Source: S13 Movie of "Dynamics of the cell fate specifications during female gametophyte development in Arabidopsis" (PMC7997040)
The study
The authors film living Arabidopsis thaliana ovules cultured in vitro to follow development of the female gametophyte, which forms one egg cell, one central cell, two synergid cells and three antipodal cells. They also compare gene expression between its cell types, in wild type and in the myb98 mutant, which lacks a transcription factor needed for normal synergid cells.

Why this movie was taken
SBT4.13 was earlier identified as an egg cell-specific gene. Here myb98 ovules carry SBT4.13pro::SBT4.13–mClover, a green fluorescent fusion protein under the gene's own promoter, shown in greyscale in the frames supplied; a separate movie shows the wild type. Images were taken every 10 min by spinning disk confocal microscopy. The clock is hr:min, with zero at first detection of the reporter. The file has two parts, apparently two ovules shown one after the other, so the clock probably restarts midway. Playback is 15 frames per second. Scale bar 20 µm.

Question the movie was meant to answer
When and where in the female gametophyte is the SBT4.13 reporter seen when MYB98 is missing?

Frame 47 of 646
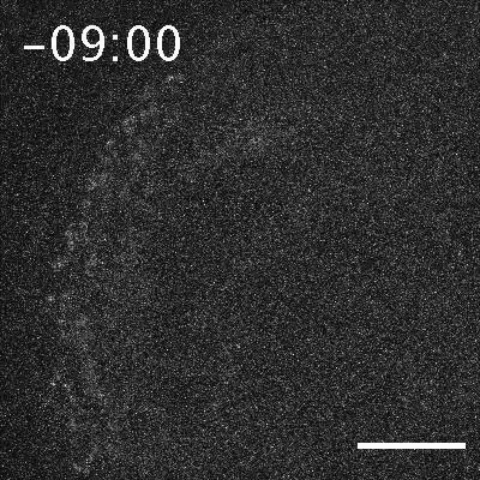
The frame shows an Arabidopsis ovule nine hours before its female gametophyte first makes detectable SBT4.13–mClover. Maternal integuments enclose the gametophyte, or embryo sac. In wild-type Arabidopsis, three rounds of nuclear division followed by cellularization normally produce the seven cells. The egg cell and two synergids lie together at the micropylar end, where the pollen tube enters, with the central cell behind them and the antipodals at the opposite, chalazal end. The egg and central cell are fertilized, while the synergids attract and receive the pollen tube, relying on MYB98 to switch on many of their secretory and attractant genes.

SBT4.13 encodes a subtilisin-like protease, and its fusion protein serves here as a marker of egg-cell gene expression. Without MYB98, the reporter may stay confined to the egg, or would-be synergids may also switch it on, which would suggest that MYB98 helps keep egg genes off in them.

For now, no cell within the ovule stands out with reporter. The faint, speckled signal tracing the ovule's curved flank, and a diffuse patch deeper in, are probably autofluorescence from maternal tissue, perhaps integument plastids. The embryo sac's own stage is unreadable, because without reporter its cells and nuclei have no contrast.

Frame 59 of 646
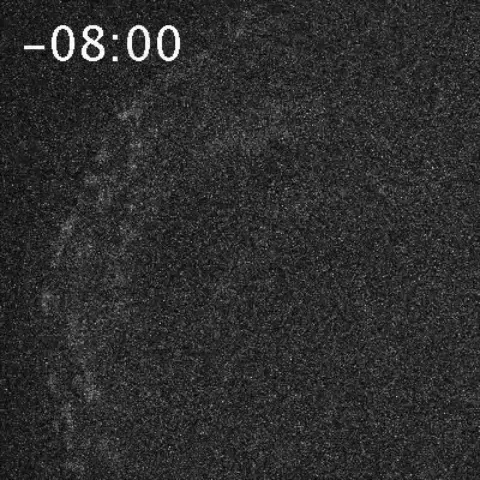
The embryo sac still makes no detectable SBT4.13–mClover an hour later. No cell inside the ovule rises above background, and the diffuse deeper patch flickers without steadily gaining strength, so it does not behave like a reporter accumulating in a cell. Transcription could have begun below the detection limit, because fluorescence appears only after enough fusion protein has been made and its mClover has matured.

The maternal flank remains the clearest signal. Its specks now fall into two rough rows, one along the ovule surface and one just inside, as if lining the outer and inner faces of a cell layer, probably the outer integument. That would fit plastids held in thin cytoplasm around large vacuoles, supporting the earlier autofluorescence reading. The specks change position between time points, which could reflect organelle movement, but slight growth or focus drift would look the same.

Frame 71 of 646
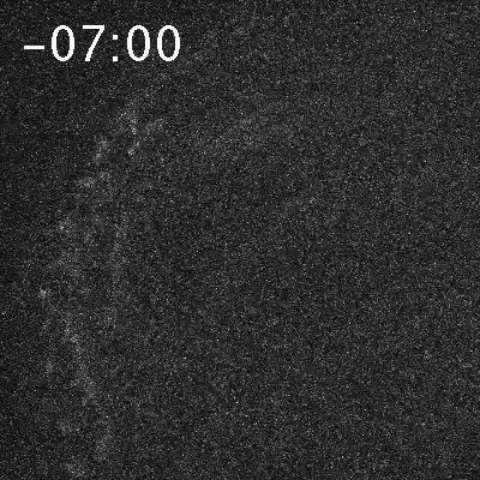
The embryo sac remains without detectable SBT4.13–mClover seven hours before onset, so neither the egg cell nor the would-be synergids yet show this egg-cell marker. The diffuse patch deeper in the ovule stays in the same place and wavers in strength without building up over the hour. That makes it more likely to be steady background from maternal tissue than a cell beginning to accumulate the fusion protein.

In the maternal flank, the specks regroup within ten minutes while the flank itself keeps its outline and position. Streaming of plastids through living integument cells would probably do this, though small focus changes could contribute. A fainter third line runs inside the two rows along part of the flank, perhaps the inner face of a second cell layer. The outer integument of Arabidopsis is known to have two layers, so the specks may mark both, rather than only one as suggested earlier.

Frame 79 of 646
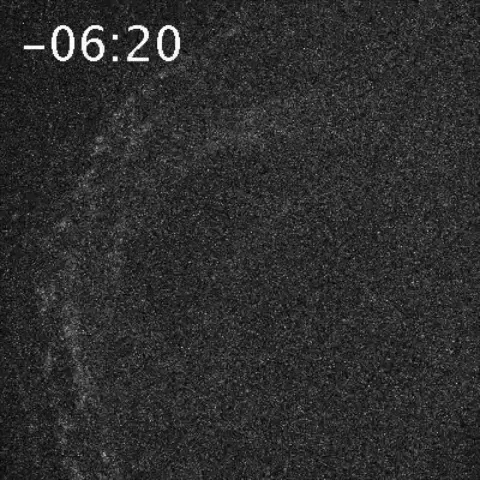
The embryo sac still shows no detectable SBT4.13–mClover at −6:20, so neither the egg cell nor the would-be synergids have visibly switched on this egg-cell marker. The deeper patch varies in strength from one time point to the next without building up. It often looks like a slanting streak rather than a rounded cell, which fits background from a maternal cell layer, perhaps the inner integument, better than a gametophyte cell filling with fusion protein.

The integument cells keep their arrangement while the specks within them partly regroup. Around the curve of the ovule, the brightest surface clump at −6:30 stays in place, while the one just inside it weakens into smaller dots. Some plastids may therefore hold their positions while others move in the thin cytoplasm, but noise or a slight focus shift could also weaken a clump for one time point. The unchanged flank outline suggests the ovule has neither collapsed nor swollen noticeably in culture.

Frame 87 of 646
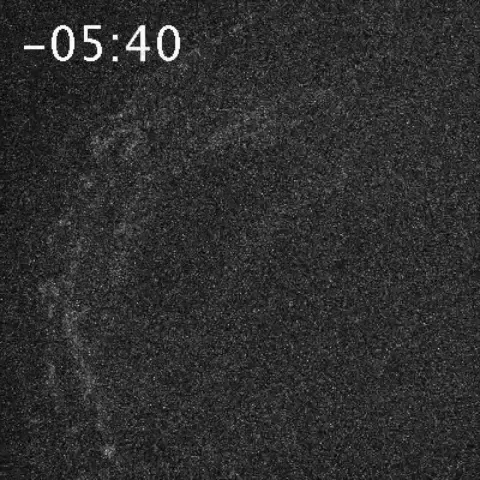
The embryo sac still makes no detectable SBT4.13–mClover at −5:40, so loss of MYB98 has not produced visible early expression of this egg-cell marker in any gametophyte cell. The deeper streak persists through these forty minutes with no sustained gain, again behaving like background.

The innermost line along the flank and this streak now look like two stretches of one curved boundary around a darker interior. That supports placing the streak in a maternal layer, perhaps the inner integument. The darker space could include the embryo sac, whose unlabelled cells and large vacuoles would give little signal, but no gametophyte boundary can be identified.

Nearer the surface, the integument specks go from two separate rows at −6:10 to a looped cluster at −5:40. Plastids carried around a vacuole in the thin cytoplasm could produce this, though a small focus change remains possible.

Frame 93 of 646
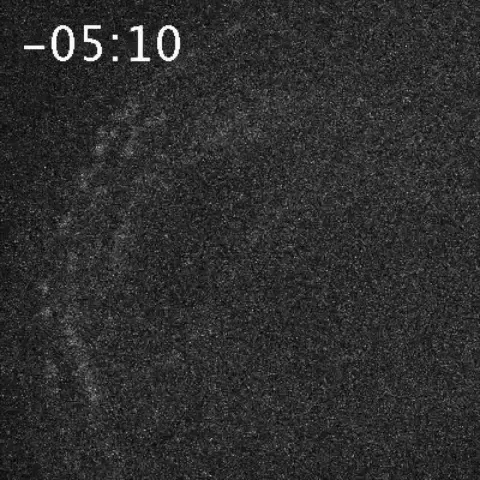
The embryo sac still shows no detectable SBT4.13–mClover at −5:10, so neither the egg cell nor any would-be synergid has visibly turned on this egg-cell marker. The maternal streak deeper in the ovule is more diffuse than at −5:40 but has wavered like this before, and again it shows no build-up of fusion protein.

The integument cells around the curve keep rearranging their contents. The looped cluster seen at −5:40 breaks into separate spots, spreads along the surface by −5:20, and lies in two short rows by −5:10. A return to rows within half an hour fits plastids circulating in thin cytoplasm around a vacuole better than a lasting change in cell shape, although focus shifts could still contribute.

A very faint line also borders the far side of the darker interior at several of these time points. If real, it makes that space an elongated compartment, which could hold the embryo sac or simply be weakly fluorescent, vacuole-rich maternal cells.

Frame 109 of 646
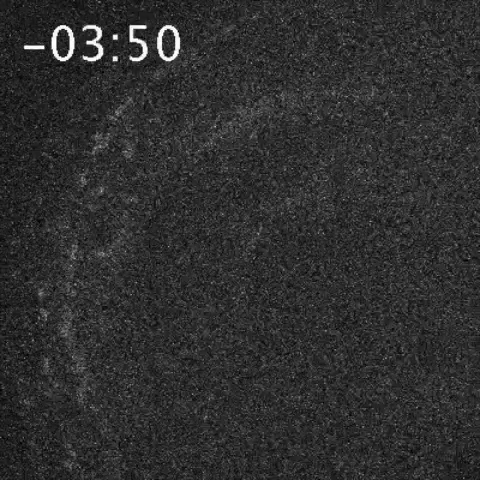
The embryo sac still shows no detectable SBT4.13–mClover at −3:50, so loss of MYB98 has not led to visible early expression in the egg cell or would-be synergids. The inner maternal streak lengthens into a thin arc at −4:50, shrinks to a short patch at −4:30 and is a broader band now. Signal that rises and falls along the same curve fits autofluorescence from a cell layer, not fusion protein accumulating in a cell.

The faint line on the far side of the darker interior returns at −4:50, −4:10 and −3:50, making it more likely to be a real tissue boundary, though whether the embryo sac lies within remains unknown.

In the flank, the innermost line breaks into spots by −4:30, then from −4:10 slants outward toward the second row. Plastids gathering along a cross wall, or in a cytoplasmic strand through the vacuole, could produce this, as could a slight focus shift.

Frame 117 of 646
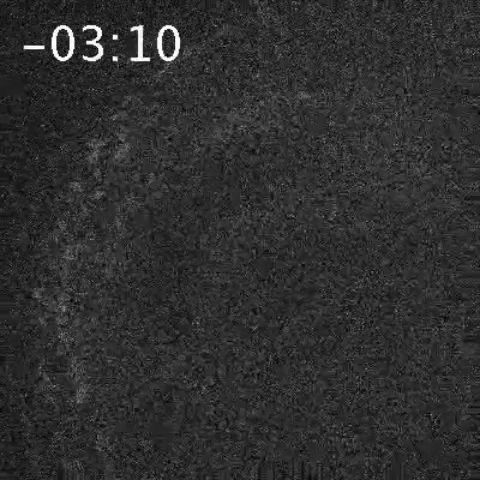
The embryo sac still shows no detectable SBT4.13–mClover at −3:10, so three hours before onset neither the egg cell nor any would-be synergid visibly makes this egg-cell marker without MYB98. The inner maternal streak stays a band at −3:30, then fades to a broken patch, again the wavering expected of background rather than accumulating fusion protein. The boundary on the far side of the darker interior can no longer be followed, but compression now smooths away such faint signal, so its loss says nothing about the tissue.

In the integument flank, the slanting line is gone by −3:30, and a faint innermost row running along the flank is discernible again by −3:10. That transience argues against a fixed cross wall, which I had suggested earlier, and fits plastids passing through a temporary cytoplasmic strand, or a small focus shift. The two outer rows persist, with their specks regrouped, so the maternal layers appear to keep their arrangement.

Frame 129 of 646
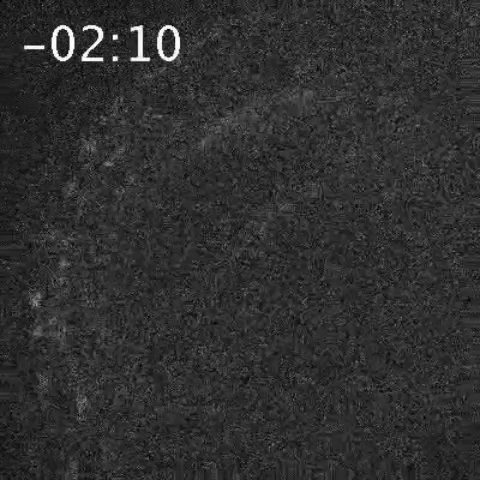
The embryo sac still shows no detectable SBT4.13–mClover at −2:10, so two hours before onset neither the egg cell nor any would-be synergid visibly makes this egg-cell marker without MYB98. The inner maternal streak is a clear arc at −3:00, weakens by −2:40 and is distinct again from −2:30. It stays a thin line and is no stronger than before, which again fits background from a cell layer rather than reporter filling a cell.

The line on the far side of the darker interior reappears at −3:00, −2:50, −2:30 and −2:10 in the same place, roughly parallel to the arc. That strengthens the case for a real elongated compartment, possibly enclosing the embryo sac.

In the integument flank, the specks gather into fewer, more compact clumps by −2:20, leaving gaps along the rows. Plastids bunching in the thin cytoplasm probably explain this, though a focus shift could too.

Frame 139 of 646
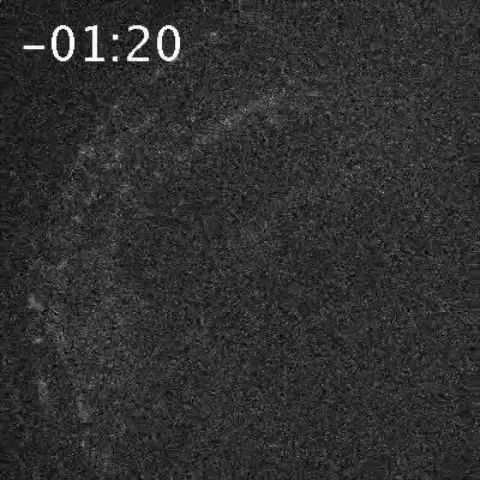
The embryo sac may be making its first trace of SBT4.13–mClover by −1:20. From about −1:40 an extremely faint haze rises just inside the innermost flank row and is now above anything seen there earlier. It has no cell outline and is weaker than the integument specks, so neither the egg cell nor a would-be synergid can be named as its source. New fusion protein with slowly maturing mClover would begin this way, but out-of-focus maternal background is not yet excluded.

The layer around the darker interior is easier to trace. At −1:50 the innermost flank row runs up around the curve and almost meets the inner arc, which supports the earlier idea that they are two stretches of one boundary, perhaps the inner integument or the face next to it. The far-side line persists through −1:30 and is only barely discernible now, within its usual flicker.

In the outer flank, specks lie in separate rows until −1:30, then a faint line slants from the surface row toward the second row. Plastids in a temporary cytoplasmic strand could again produce this, as could a slight focus shift.

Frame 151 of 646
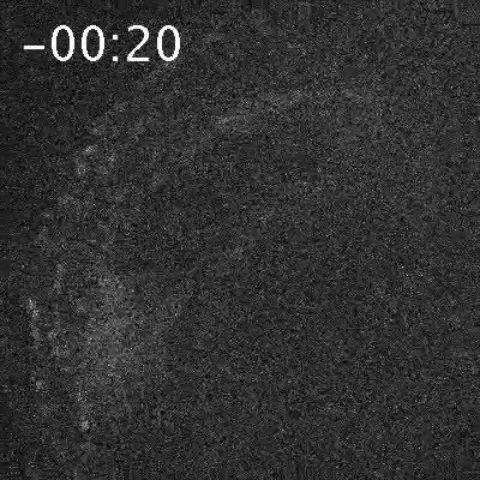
The embryo sac is now accumulating a signal that behaves like SBT4.13–mClover. The faint haze just inside the innermost flank row strengthens at nearly every time point, becomes a broader patch by −0:40 and is more than twice as strong now as at −1:20. Unlike the wavering maternal streak, it gains steadily in one place, as expected if newly made fusion protein is maturing in a cell. It comes just before the movie's stated first detection, so the signal probably passes through a faint phase before the authors' threshold.

The glow lies at the flank end of the darker compartment between the inner arc and the far-side line, which supports that compartment holding the embryo sac and suggests this is its micropylar end. The patch has no cell outline, perhaps because its source is out of focus, so it could come from the egg cell, a would-be synergid or several cells. A maternal source now looks unlikely. The arc itself does not gain strength, and the integument specks keep regrouping as before.

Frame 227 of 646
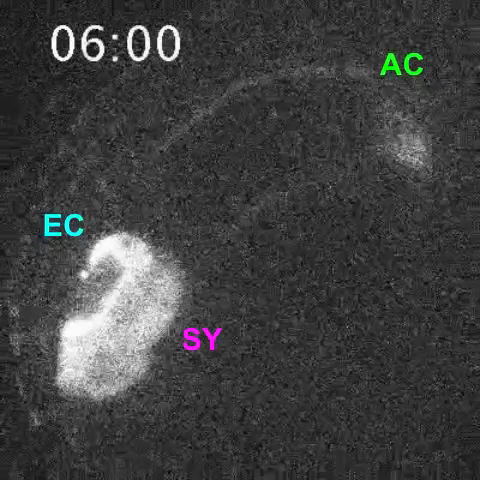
The egg apparatus switches on SBT4.13–mClover strongly. By 00:50 the reporter fills a cell-shaped cluster spanning the future egg and synergid positions, with a small brighter knob on the egg side. Both positions gain signal through 06:00, but the egg cell (EC) pulls ahead from about 01:10 and clearly by 02:10. Its fusion protein then concentrates in a curved band around a dark hollow, probably a vacuole pressing the cytoplasm aside. The synergids (SY) fill more evenly. In a gene identified as egg cell-specific, this suggests that without MYB98 the synergids adopt part of the egg program, although fusion protein passing from the egg could contribute. In the study's wild-type ovule, only the egg cell is labelled over the same hours.

The antipodal cells (AC), at the opposite end, begin a weak rise at about 00:20–01:00 that continues through 06:00, so expression reaches beyond the egg apparatus. The large interior between stays dark, so the central cell makes no detectable reporter.

The elongated compartment is therefore the embryo sac, its flank end micropylar as suggested. The arc and far-side line mark its two edges. The wild-type ovule has the same pair of lines before any reporter, so they are background, probably from the maternal layer lining the sac.

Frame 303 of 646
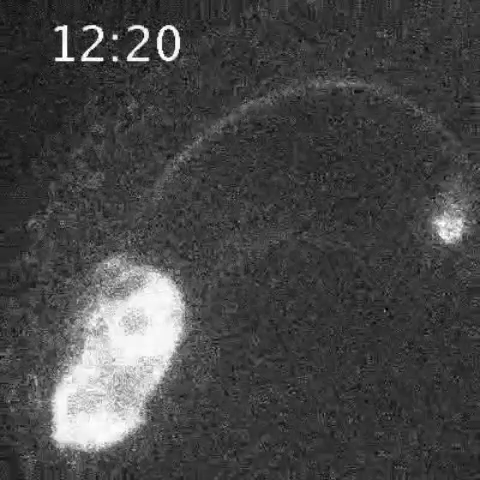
The synergids keep accumulating SBT4.13–mClover. Their even signal at 06:00 brightens steadily and reaches the display limit in places by about 08:10. The egg's brightest cytoplasm was already at that limit, so whether the synergids truly catch up cannot be judged. Such sustained gain fits continued egg-gene expression in synergids lacking MYB98, but protein passing from the egg remains possible.

In the egg cell, the rim around the dark hollow is nearly complete by 08:10, supporting a large vacuole surrounded by thin cytoplasm. By 12:20 that hollow is mostly out of view, and a small round void lies within a bright cell at the chalazal end of the cluster. It could be a nucleus excluding the fusion protein or a small vacuole; cell movement or a focus shift could have revealed it.

The antipodal signal condenses from a diffuse patch into a spot whose peak roughly doubles, perhaps as cytoplasm concentrates. The egg apparatus lengthens and the sac curves further, consistent with continued growth in culture. The central cell still lacks detectable reporter in its interior.

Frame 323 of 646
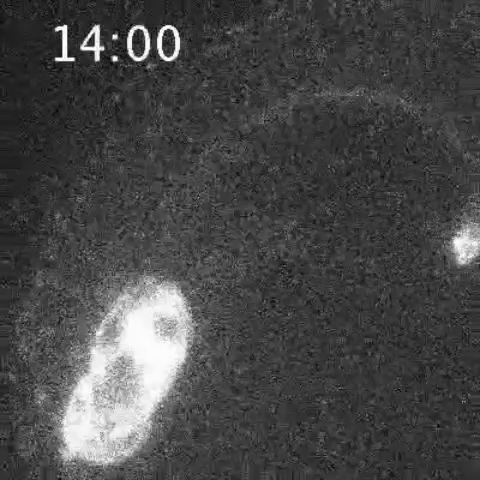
The egg apparatus maintains strong SBT4.13–mClover fourteen hours after onset. Without MYB98, synergid expression of this egg-cell marker is therefore not a brief pulse, although a long-lived fusion protein could outlast transcription, and saturation hides changes in the brightest cytoplasm.

The bright chalazal cell may be the egg or a synergid. Cytoplasm and a round void at the chalazal end, with hollows toward the micropyle, would fit egg polarity. The cell lies on the side labelled synergid, however, and the egg's large hollow has gone out of view beside it. A synergid that has taken on egg-like organization is therefore possible. The void fades from view around 13:00–13:10 and reappears by 13:30 nearer the cell's side, remaining there at 14:00. A similar-sized void on return favours a nucleus, particularly because a protease with a signal for entering the ER (PMC7037345) would be expected to surround it and stay out of it, but a small vacuole is still possible. The larger hollows toward the micropyle split, merge and change shape, as dynamic vacuoles would, though focus shifts contribute.

The antipodal spot persists as the sac shifts as a whole. The arc fades, mostly at its micropylar end, and the central cell's interior remains without detectable reporter.

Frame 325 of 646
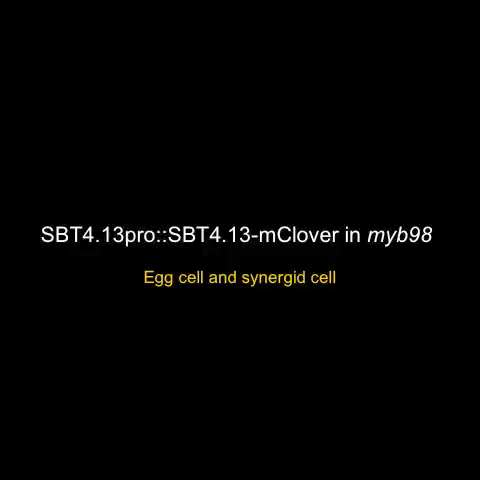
No living tissue is shown now: the record of the first ovule ends at 14:00 with its egg apparatus and antipodal spot still bright. A title card introduces the second part, again SBT4.13–mClover in myb98, labelled "Egg cell and synergid cell". The signal therefore vanishes because of an edit, and says nothing about cell death or loss of the fusion protein.

The card that opened the first ovule named "Egg cell, synergid cell, and antipodal cell", so the authors are presenting two expression patterns. In one, egg-gene activity without MYB98 reaches the antipodals as well; in the other it is reported only in the egg and synergid. Synergid expression would then be the shared effect and antipodal expression a variable one. The singular "cell" does not show that only one synergid is affected, because the three antipodals were also named in the singular. The coming ovule must show how many synergid cells respond, with its clock probably restarting.

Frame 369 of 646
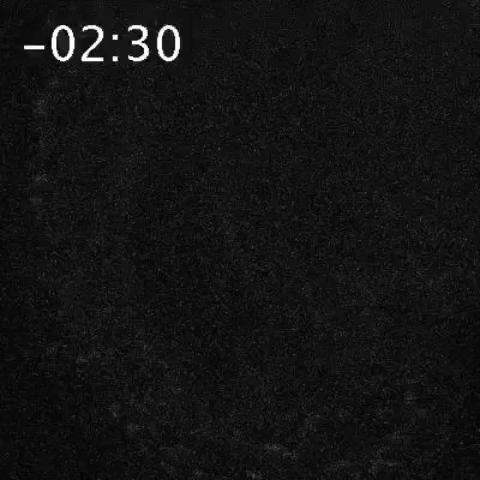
A second myb98 ovule now comes into view, and its embryo sac makes no detectable SBT4.13–mClover two and a half hours before its own onset. Neither the egg cell nor any would-be synergid stands out above the noise. The restarted clock confirms that zero is set separately for each ovule, so equal clock times mean equal time from first detection, not necessarily the same developmental age.

Sparse, weak specks lie along one flank and around the curved end of the ovule, much as in the first ovule's integument, so they are probably autofluorescence from maternal plastids. They are barely above background here, perhaps because this ovule lies deeper or is imaged differently. The embryo sac's outline and its micropylar end cannot yet be identified. Whether reporter will appear in one synergid or both, and whether the antipodals stay dark, therefore remains open.

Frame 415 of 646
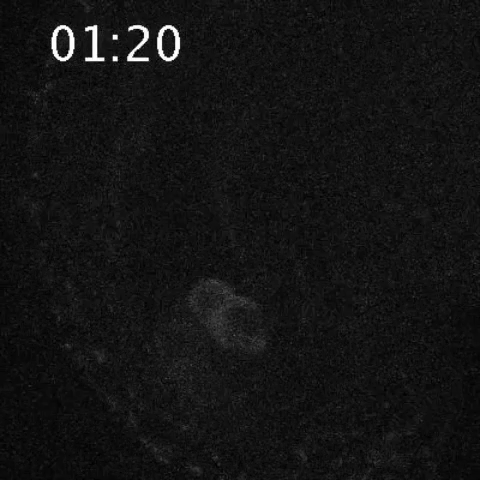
One cell of the embryo sac, probably the egg cell, switches on SBT4.13–mClover first in this ovule. A faint patch at −00:30 becomes a compact, rounded cell by 00:10 and keeps gaining signal, as fusion protein is made and matures. By 01:20 the signal outlines two adjoining dim hollows. They could be the nucleus and a vacuole, both free of fusion protein, in one egg cell that is becoming polarized, but two neighbouring cells are not excluded.

A weaker, diffuse glow emerges beside it by 00:40 and strengthens by 01:20. It lies on one side only, toward the curved end of the ovule, where blur from the bright cell alone should spread more evenly. It may therefore be one or both synergids starting the same program later or more weakly, although protein passing from the egg remains possible. In the first ovule, egg and synergid positions lit up together before the egg drew ahead.

The darker compartment leading away from the bright cell is probably the rest of the embryo sac, and no central cell signal is detectable there. Its far, chalazal end cannot be located and may lie near or beyond the edge of the field, so the antipodals cannot yet be judged.

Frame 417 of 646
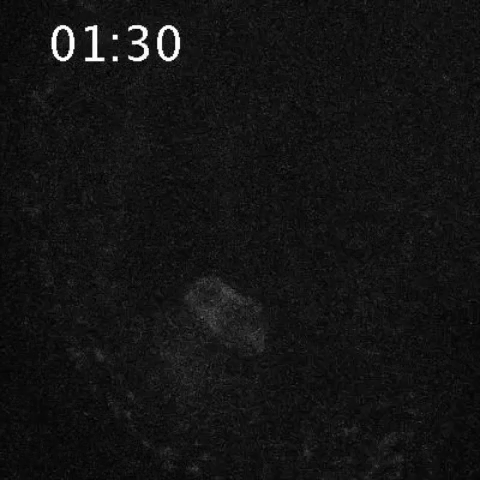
The probable egg cell goes on gaining SBT4.13–mClover ten minutes later, though only slightly. Its two dim hollows are harder to make out: the larger one holds more weak signal, while the smaller one remains faintly visible. A vacuole changing shape could do this, but the maternal specks along the flank have softened too. A slight focus shift onto cytoplasm above or below the hollow is therefore at least as likely.

The signal now forms one continuous elongated body with no clear line between its two halves. This slightly favours a single cell with internal compartments over two neighbours, but does not settle it. The weaker glow on the side toward the curved end of the ovule also edges up, continuing its rise since 00:40 while neighbouring tissue stays flat. A steady gain fits fusion protein accumulating there, so synergid expression remains probable, though transfer from the egg is still possible. The central cell region has no detectable reporter, and the antipodal end is still not identifiable.

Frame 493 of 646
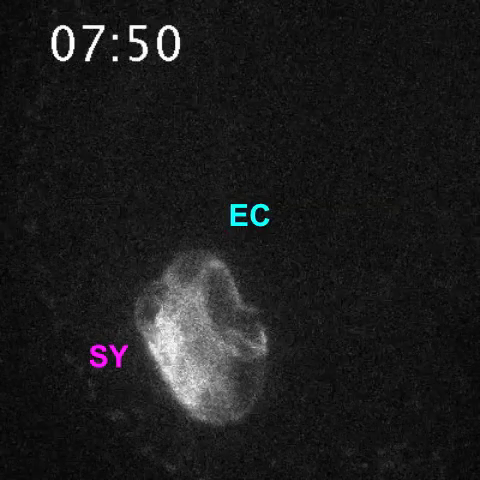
The synergid side now clearly joins the egg program: the weak glow beside the egg cell (EC) becomes a cell-shaped signal by 02:30. Its SBT4.13–mClover rises smoothly, roughly doubling every hour and a half. It passes the egg's brightest rim by about 06:10 and far outshines it by 07:50. The labels support the egg as the cell that switched on first, so synergid (SY) expression follows it in this ovule. Protein simply leaking from the egg should not exceed its source, so this favours synthesis in synergids lacking MYB98. The comparison is imperfect, because the egg's cytoplasm is spread thinly around a hollow, probably a vacuole.

The synergid signal concentrates along its outer flank, and a dim pocket lies at its chalazal end from about 05:30. A round dim spot, probably a nucleus excluding the fusion protein, stands within this cell from 06:30 to about 07:20. A chalazal vacuole with the nucleus nearer the micropyle would fit known synergid polarity, suggesting that some synergid organization remains despite egg-gene expression. A dimmer lobe beside the brightest cytoplasm could be the second synergid, but no boundary settles this. The central cell remains without detectable reporter, and the antipodal end is not clearly in view.

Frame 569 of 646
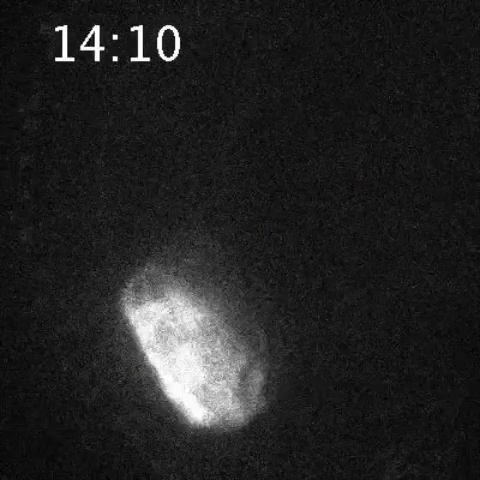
The synergid side goes on accumulating SBT4.13–mClover and becomes by far the strongest signal in the embryo sac. Its outer flank is nearly saturated from about 09:30 and still bright at 14:10. Such a sustained gain, far beyond the egg's signal, strengthens the case that synergids lacking MYB98 make the protein themselves. The round dim spot inside this cytoplasm shows again diffusely by 10:30–11:00, is sharpest at 12:10 and then blurs. It is probably a nucleus excluding the fusion protein, though a small vacuole is possible. The dim pocket at the cell's chalazal end changes shape but persists to 14:10, again fitting a synergid-like vacuole.

The egg cell changes the other way. Its cytoplasm thins to a weak rim around the hollow by 12:10, and only haze remains at 14:10. The egg may have moved out of focus, because the synergid's internal detail softens too. Falling expression is also plausible, since the egg in the study's wild-type film dims over similar hours, and egg collapse is not excluded. The central cell still shows no detectable reporter, and the antipodal end is not clearly in view.

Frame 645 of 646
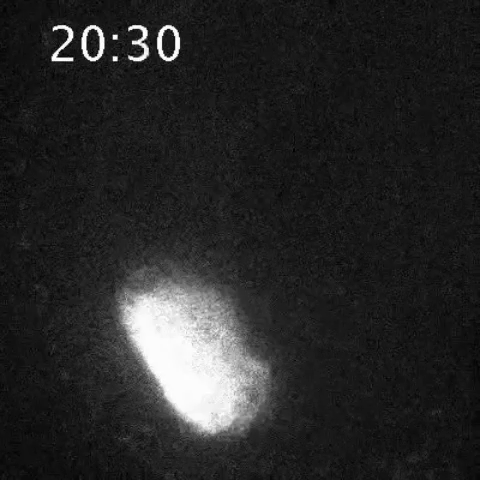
The synergid side keeps accumulating SBT4.13–mClover through 20:30, when near-saturation covers most of its cytoplasm. Expression of this egg-cell marker without MYB98 is therefore prolonged here, although a stable fusion protein could build up even as synthesis slows.

The pocket at the chalazal end of the bright cell becomes a round hollow with a thin bright rim, clear at 15:10 and changing shape until about 19:50 before blurring. It is probably a vacuole, though part of the egg cell is not excluded. A nucleus-like dim spot is clear at 15:20–15:50 and again at 17:20. Smaller hollows in the weaker lobe at the opposite side could mark a second synergid. This internal structure argues against cell collapse.

The egg cell does not clearly return, so its fate remains unresolved, and the central cell shows no detectable reporter. In both ovules, synergid-positioned cells join the egg in showing the marker. Antipodal signal appears only in the first, but the chalazal end of this sac is near or beyond the edge of view, so its absence here is weak evidence. The shared result supports MYB98 helping to keep an egg-cell gene off in synergids, but one marker cannot show full conversion to egg fate.

